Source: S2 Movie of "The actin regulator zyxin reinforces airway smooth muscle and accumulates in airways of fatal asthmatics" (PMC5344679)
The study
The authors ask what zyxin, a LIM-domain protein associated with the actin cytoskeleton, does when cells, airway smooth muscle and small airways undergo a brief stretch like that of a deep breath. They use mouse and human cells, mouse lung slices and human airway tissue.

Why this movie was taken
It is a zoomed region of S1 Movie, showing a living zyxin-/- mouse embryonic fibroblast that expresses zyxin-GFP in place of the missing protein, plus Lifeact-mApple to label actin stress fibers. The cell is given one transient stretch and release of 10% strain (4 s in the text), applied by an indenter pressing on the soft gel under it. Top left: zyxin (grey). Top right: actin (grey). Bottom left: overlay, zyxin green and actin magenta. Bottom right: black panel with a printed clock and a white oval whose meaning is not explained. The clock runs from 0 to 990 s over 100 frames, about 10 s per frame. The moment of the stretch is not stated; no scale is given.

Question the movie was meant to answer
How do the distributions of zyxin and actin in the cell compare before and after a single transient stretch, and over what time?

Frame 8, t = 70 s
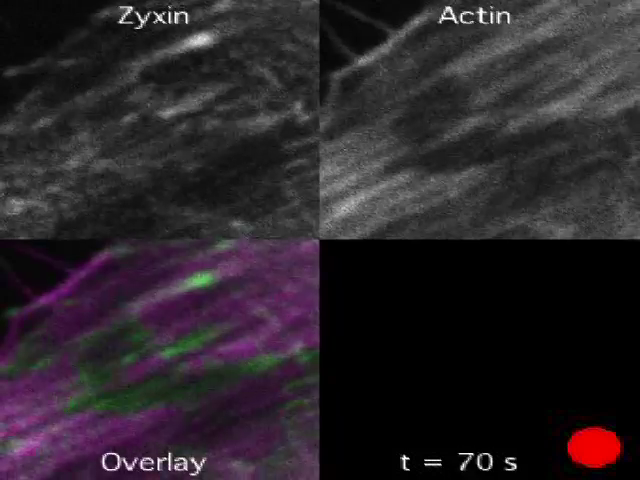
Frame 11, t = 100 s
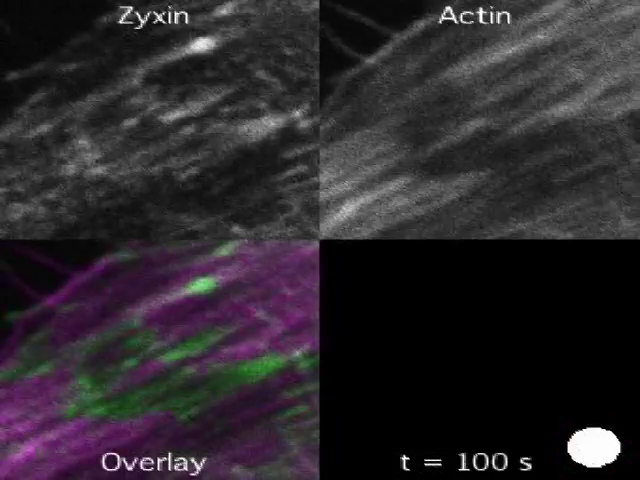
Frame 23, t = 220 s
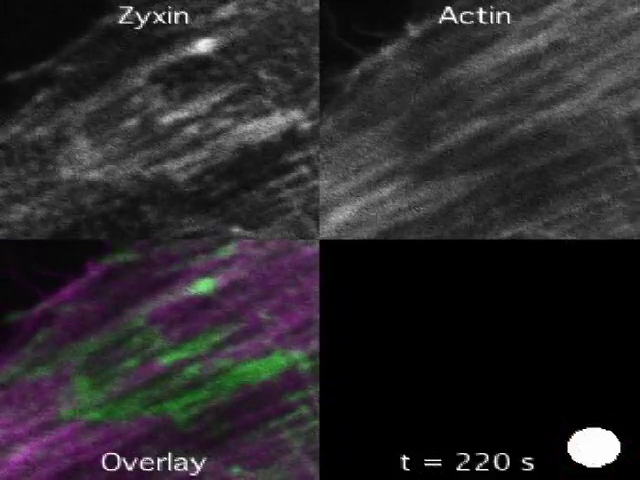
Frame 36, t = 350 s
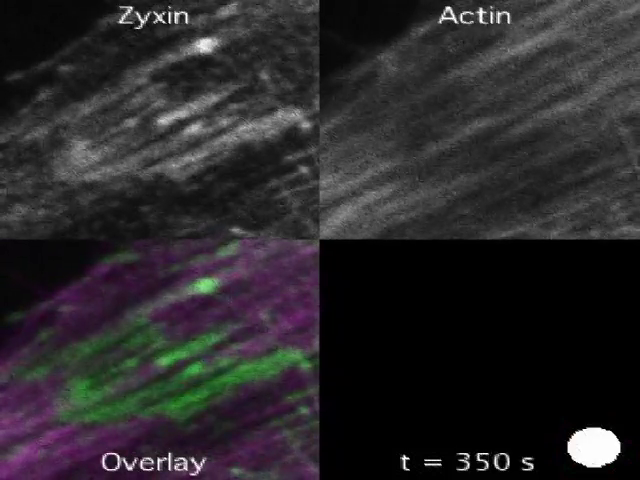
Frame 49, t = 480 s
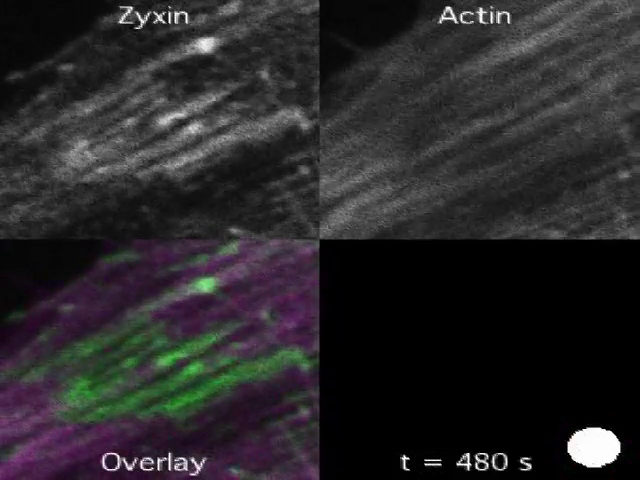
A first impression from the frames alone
Bundles that keep or gain actin lose zyxin and stay zyxin-poor to the end. Frames: before the stretch these bundles carried zyxin puncta. From 70 s the segments leading into the band show denser actin and weakening zyxin. The bundles below remain zyxin-poor to the end, and the preserved island is a zyxin-poor gap for most of the movie. Known: zyxin LIM domains bind strained actin, so unloading should release zyxin. Inference: neighbouring segments may have recoiled and shortened as weak segments yielded, making zyxin loss a map of tension drop in the same fibers. Competition for a limited zyxin pool is the alternative. Recoil predicts loss in segments in series with the damage; competition predicts loss in all unstrained bundles.

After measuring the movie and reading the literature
One recoiling fibre stump loses zyxin
In one cell given a brief stretch, the cables on both sides of one tear sprang back, and the stump on one side lost about a fifth of its repair protein zyxin while its actin grew denser, but other tears in the same cell did not show this consistently and the cause was not tested.

The count first: this is one stump of one tear in one cell. A test of the same prediction at 13 tear candidates in that cell gave the expected sign in only 6, which is chance. No second cell exists in the files, and tension was never measured.

Stress fibres are contractile cables. After one stretch a band of them thinned, actin falling to 0.46 of baseline, and zyxin later accumulated there, which is the paper's published result. I asked what happened to the intact fibre alongside.

The stumps recoiled. Texture tracking shows material below-left of the band moving away by about 17-20 pixels and material above-right by 16-23. In the whole-cell movie, motion is greatest at the tear edges and fades to near zero some 40 pixels away, so the flanks shortened. This part is seen directly.

In the lower-left stump zyxin fell about 20% by 100 s while actin rose 12-15%. Tracking the same material gives zyxin 0.84 and actin 1.19, and the whole-cell movie gives 0.84 and 1.07. Simple bunching would raise both, so zyxin was probably released. The right flank is mixed: loss in one zoom window, none in the whole-cell box.

Several results count against a tension map. Tracked zyxin did not vary with shortening (0.86-0.90 in all classes up to 40% extension); the ratio's ordering came from actin density. Lanes beside the tear also dropped, to 0.81 and 0.85, and off-lane boxes dipped later. My left box was chosen after seeing the map, so its comparison with intact boxes is descriptive.

Competition for a limited pool fits no better: cytoplasmic zyxin and intact fibres elsewhere held up, and the early loss came while the tear core was still below baseline. Defocus alone would not raise actin where zyxin falls, but cannot be fully excluded.

The first reader overreached. Bundles below the band lost actin and zyxin together over time. The island recovered its ratio by about 200 s. The stump did not keep its actin, and its corrected ratio recovered part-way, from 0.73 to 0.84.

The paper plots only the strain site; its Fig 1A kymograph contains dim flanks without comment in the legend. The nearest paper opened, PMC3749209, describes lengthening between flanking marks and zyxin leaving adhesions on loss of tension. Colombelli 2009, unopened, may already cover the principle. What may be new is one recoiling stump losing zyxin after a stretch. I score it low.

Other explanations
Focus or tilt after indentation, about 0.15: fine zyxin contrast in the inflow drops about 8% at frame 8 and returns by frame 21; actin rises in the same window and zyxin rises at right-low. Unlikely alone; no z-stack. 
Limited-pool competition, about 0.15: intact boxes away from the tear have median zyxin 1.05 and cytoplasmic zyxin is 1.00-1.04 to 220 s; the early fall occurs while tear-core zyxin is still below baseline, 0.76 then 0.93, although other sites in the cell gain zyxin at that time. Slow later decline (0.82 to 0.73 by 430-490 s) and falls in off-lane boxes (corrected z/a 0.85 left at 190-230 s, 0.89 right at 430-490 s) leave room for a contribution. 
General post-stretch zyxin loss or local shuffling not tied to series position, about 0.15: lanes 12-24 px beside the tear also fell (0.81, 0.85), and the 6 of 13 result fits this; but those lanes were partly displaced too. 
Translation of zyxin-poor material into fixed windows, about 0.10: likely for 'below' and island; tracking keeps the left-stump loss. Photobleaching explains much of the late fading (whole-cell actin 0.71, zyxin 0.90), not the step at 70 s. 
Active compression without tension loss: not separable; PMC5477492 saw zyxin gain in an actively contracting region.

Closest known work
Nearest opened: PMC3749209. Same: fibre segments lengthen between marks flanking a strain site, zyxin accumulates at the site, and it states zyxin and paxillin exit focal adhesions when myosin tension is lost. Differs: no zyxin loss in flanking fibre segments in the passages read. Left as possibly new: zyxin falling in one recoiled stump after an imposed stretch, in one cell. 
PMC3711034 (opened): AFM damage, fibre elongation, transient zyxin at damage; no flank loss in passages read. 
PMC11118565 (opened): ablated bundles retract and zyxin goes to the strain site; no flank loss in passages read. 
PMC5477492 (opened): zyxin gained in an actively contracting region, opposite sign. 
PMC4714978 (opened): ablation relaxes ventral fibres; zyxin as repair marker. 
PMC3767655 (opened): Rho-kinase inhibition releases zyxin from adhesions, tau 7-8 min. 
Colombelli et al. 2009 J Cell Sci: not opened, no PMC id found; known from reference lists. Its title reports close correlation between force and protein localization in stress fibres; from memory it covers zyxin and retraction near laser cuts, and may already contain this.

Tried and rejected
Repeat across tears: 6 of 13, failed. Strain versus zyxin: correlation -0.08 (70 s), 0.07 (80-100 s), 0.05 (190-230 s), no relation. Whole-cell zyxin versus actin change outside tears without tracking: -0.02. First S1 masks gave z/a 0.94 series, 1.06 lateral, 1.09 far, but were contaminated by moving cell edges. Punctum spacing: peaks moved as predicted (lower-left 26 to 20 px, right 29 to 24) but at correlations of 0.16-0.30, and the lower-left peak vanished by 190-230 s; unreliable.

